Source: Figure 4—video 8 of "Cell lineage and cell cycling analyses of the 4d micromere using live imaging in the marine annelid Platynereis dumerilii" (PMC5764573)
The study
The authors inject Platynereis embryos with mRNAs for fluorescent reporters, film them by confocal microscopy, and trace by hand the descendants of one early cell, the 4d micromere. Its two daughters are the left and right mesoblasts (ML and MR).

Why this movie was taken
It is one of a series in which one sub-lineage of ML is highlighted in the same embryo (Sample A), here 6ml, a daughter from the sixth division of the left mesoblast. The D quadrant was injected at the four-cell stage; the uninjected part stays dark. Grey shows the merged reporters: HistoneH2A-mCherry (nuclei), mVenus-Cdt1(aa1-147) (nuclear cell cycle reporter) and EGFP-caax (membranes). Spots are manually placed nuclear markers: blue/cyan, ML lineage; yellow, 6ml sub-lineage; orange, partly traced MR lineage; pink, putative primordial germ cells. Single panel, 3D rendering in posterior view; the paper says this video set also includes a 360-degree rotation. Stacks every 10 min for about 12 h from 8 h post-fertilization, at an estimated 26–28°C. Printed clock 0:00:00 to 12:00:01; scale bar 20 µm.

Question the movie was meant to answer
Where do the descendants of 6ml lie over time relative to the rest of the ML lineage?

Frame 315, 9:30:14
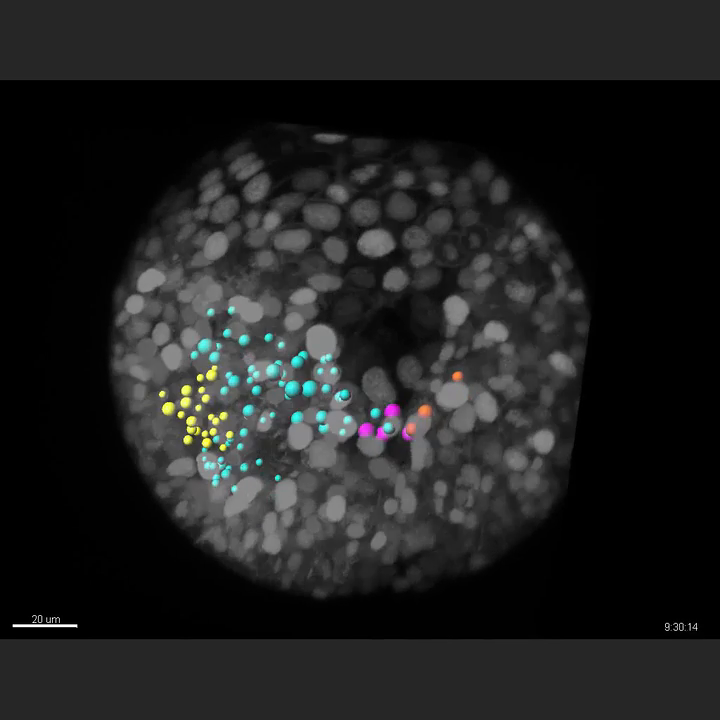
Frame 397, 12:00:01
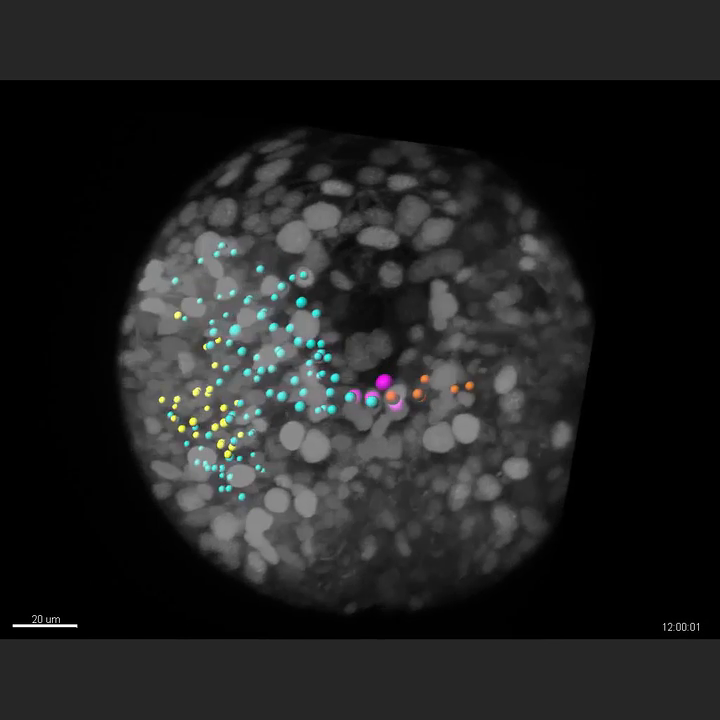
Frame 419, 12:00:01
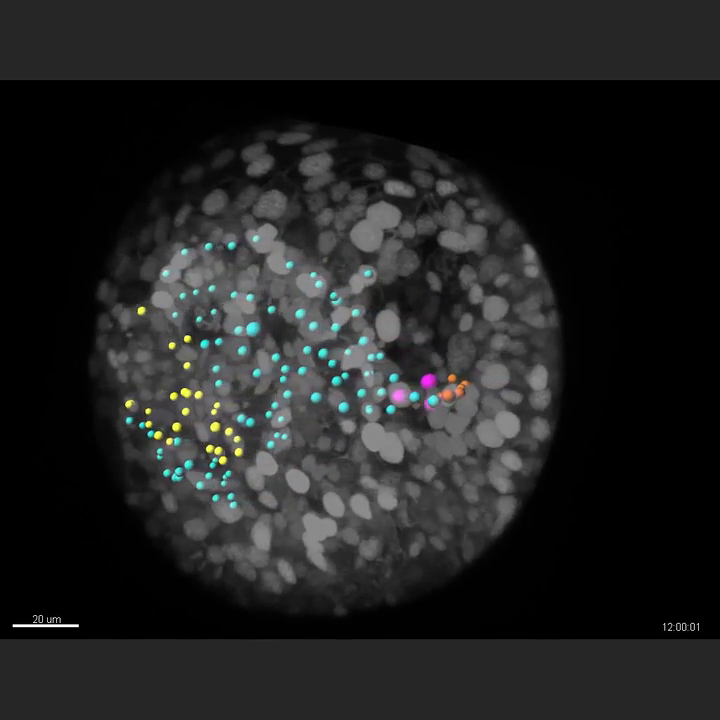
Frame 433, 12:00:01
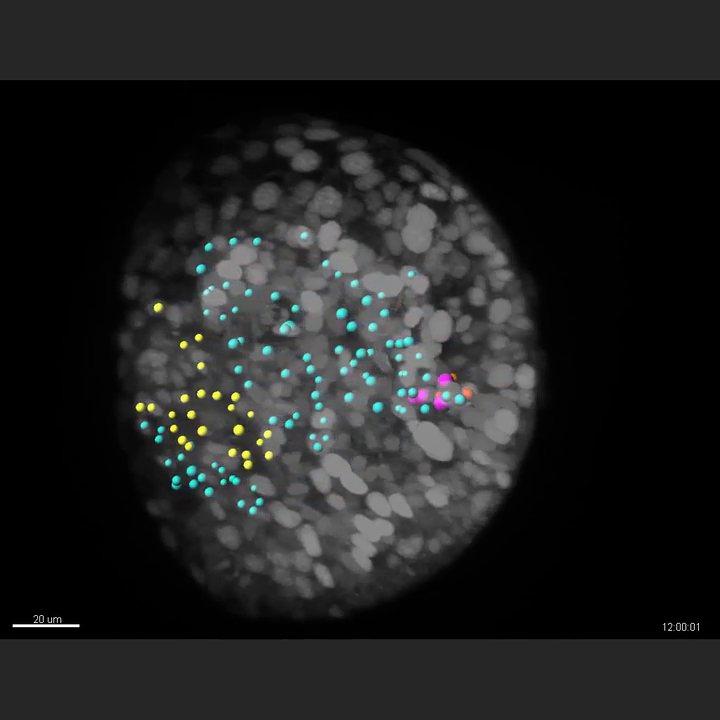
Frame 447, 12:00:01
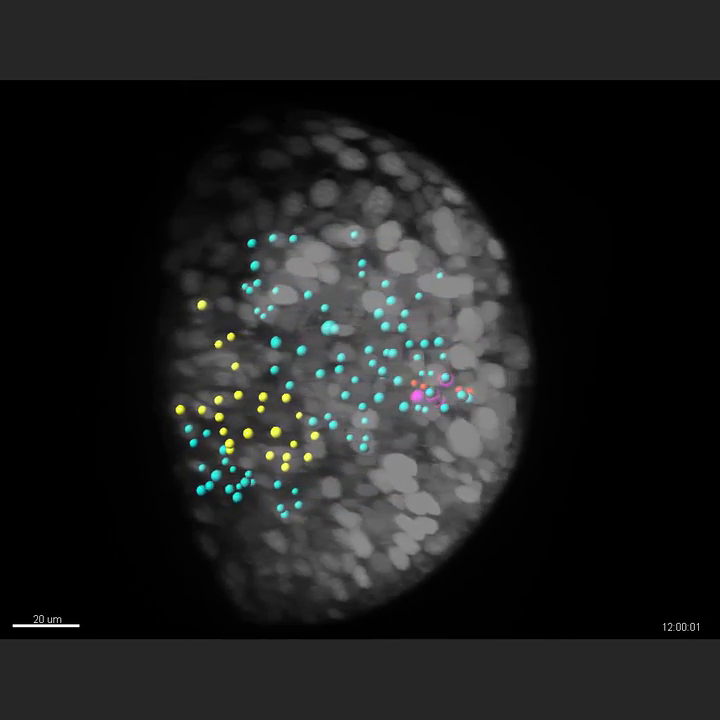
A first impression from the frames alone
The 6ml file advances in step with the leading edge of the whole ML sheet, suggesting it is drawn out by tissue elongation. Seen: between about 9:52 and 12:00 the leading 6ml cell and the foremost ML cells ahead of it both shift about 15-20 µm the same way. The distance between them stays roughly 20 µm, while the 5ml end of the sheet barely moves. Inference: the file may be carried by a locally stretching sheet instead of crawling independently. Uniform stretch does not fit fully, because 6ml's main patch stays about 20 µm long while a gap opens behind the file. That implies a stretching or intercalation zone within the clone. A group migrating together with the sheet edge remains possible. This adds to the notes, which left migration and stretching undecided.

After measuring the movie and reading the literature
Segment-1 mesoderm cells file dorsally beside a bristle sac
In one embryo, four cells of the first body segment's mesoderm spread into a line whose tip moves dorsally at about the pace of the next segment's front but faster than the neighbouring cells nearest to it, and the line ends beside a forming bristle sac, so carriage by one evenly stretching sheet is not enough to explain it.

Two decisive tests are missing: relative motion in true 3D, and membranes. Everything below concerns one file of four cells in one embryo, seen in two projections.

Late in this Platynereis recording, descendants of 6ml, founder of left segment-1 mesoderm, string out dorsally. The first reader saw this file keep pace with the front of the mesodermal sheet and suggested that a stretching sheet draws it out.

The observation holds. The tip advances about 19 µm in lateral and 23 µm in posterior view; the foremost cells advance about 17 µm. Those foremost cells belong to 7ml, founder of segment 2. The tip stays 17-25 µm from the dorsal-most 7ml cell in 15 of 15 posterior stacks, although its distance to the leftmost 7ml cell halves. The 5ml end has no net vertical motion. The gap behind the file is no larger than its internal spacings. Four existing cells spread apart, with no division seen.

The interpretation survives in part. Three of four clones, 6ml, 7ml and 8ml, lengthen dorsoventrally, so spreading is shared. But the tip does more than follow its neighbours. It outpaces the mean of its three nearest 7ml cells in 10 of 13 lateral and 10 of 14 posterior steps, a summed excess of 11-13 µm; both intervals exclude zero but are wide. The number of 7ml spots dorsal of it falls slightly, from 14 to 12 and from 11 to 9, while the clone grows. A comparison at matched level agrees in posterior view and is inconclusive in lateral view. Single neighbour tracks cross divisions or merge, so I do not count overtaken cells. This fits the first reader's own refutation test for simple carriage, in projection only; steep local strain between clones remains possible.

Then I read the figures. A supplement outlines the chaetal sacs at 12 h. Mapped onto the last frame, 4 of 22 detected 6ml spots lie near the segment-1 dorsal sac, and they are the file; two sit on the outline and two about 30% outside. The mapping uses two hand-matched points and was made after the fact. That the sac shapes the file is a guess.

The paper already reports dorsoventral spread as sacs form, and mesoderm lying between and later around the sacs. It plots the file without comment. Its other samples do not show 6ml. What is left is a detail: a separate, faster 6ml front. Cause and mechanism are untested.

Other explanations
1. Carriage by a non-uniformly stretching sheet (about 20%). For: positive velocity gradients in 6ml and 7ml (0.027 and 0.023 per stack posterior, 0.016 and 0.018 lateral); graded displacement along the file; tip and 7ml front keep step. Against a single even sheet: the tip exceeds its 3 nearest 7ml cells by 11-13 µm in both projections. Those neighbours can be 10-18 µm away, so strong local strain between clones remains possible.

2. Active directed migration (about 15%; overlaps with the preferred view). For: relative advance. Against: no protrusion resolved in the merged grey rendering; membrane channel not tested.

3. Division-driven extension (under 5%). No division seen in the four-cell file; spots match one-to-one across frames 352, 358 and 364, but the tip spot abruptly shrinks there and sampling is 10 min.

4. Drift, rotation or manual placement error (under 5%). Against: two views, still 5ml end, nearly fixed outline. Placement error cannot be checked without the stack.

A tentative pairing: the nearest 7ml cell at the start moves 5.5 µm net against the tip's 19.4 µm and their lateral distance grows from 9.7 to 17.9 µm, but it is linked through a probable division. Six forward tracks per view all lag (6 of 6 in each), but several merge onto the same spots and so are not six independent cells.

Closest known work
Nearest, and the only paper opened: PMC5764573 (the source). Same: dorsoventral spread of the mesodermal band while chaetal sacs form, dorso-ventrally stretched boundary cells, mesoderm beneath, between and later around the sacs, and the 12-h position of the 6ml clone. Left as new: the stringing out of four 6ml cells, the tip's pace relative to nearest 7ml cells, and the file's position beside the segment-1 dorsal sac.

Seen only as search results, not opened: PMC3027123 (normal development of Platynereis), PMC5356439 (Notch and chaetogenesis), PMC3724503 (Crepidula 4d), PMC2949861 (Capitella fate map). I cannot say what their full texts contain.

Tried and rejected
- Regional phase correlation for drift: near-zero steps but probably locked to static gradients; not relied on. Nuclear tracking gave few usable tracks beside the file and in the lateral view.
- Convergent extension of 6ml and 7ml: neither narrows as it lengthens. 8ml does narrow late, 34-37 to 21-25 px, so this is not excluded for 8ml.
- Tip division at frames 351-357: not adopted.
- Automatic one-step links bias towards small steps; 5ml gives a spurious inward slope (-0.053). Velocity gradients are weak evidence.
- Individual forward tracks of the 6 nearest 7ml cells per view: greedy links merge, so not counted as independent.
- Full 3D merging of the two views: vertical offset ranges from +23 to -11 px between views; not attempted.
- Tip positions were chosen by hand from detected spots; bootstrap intervals treat steps as independent.

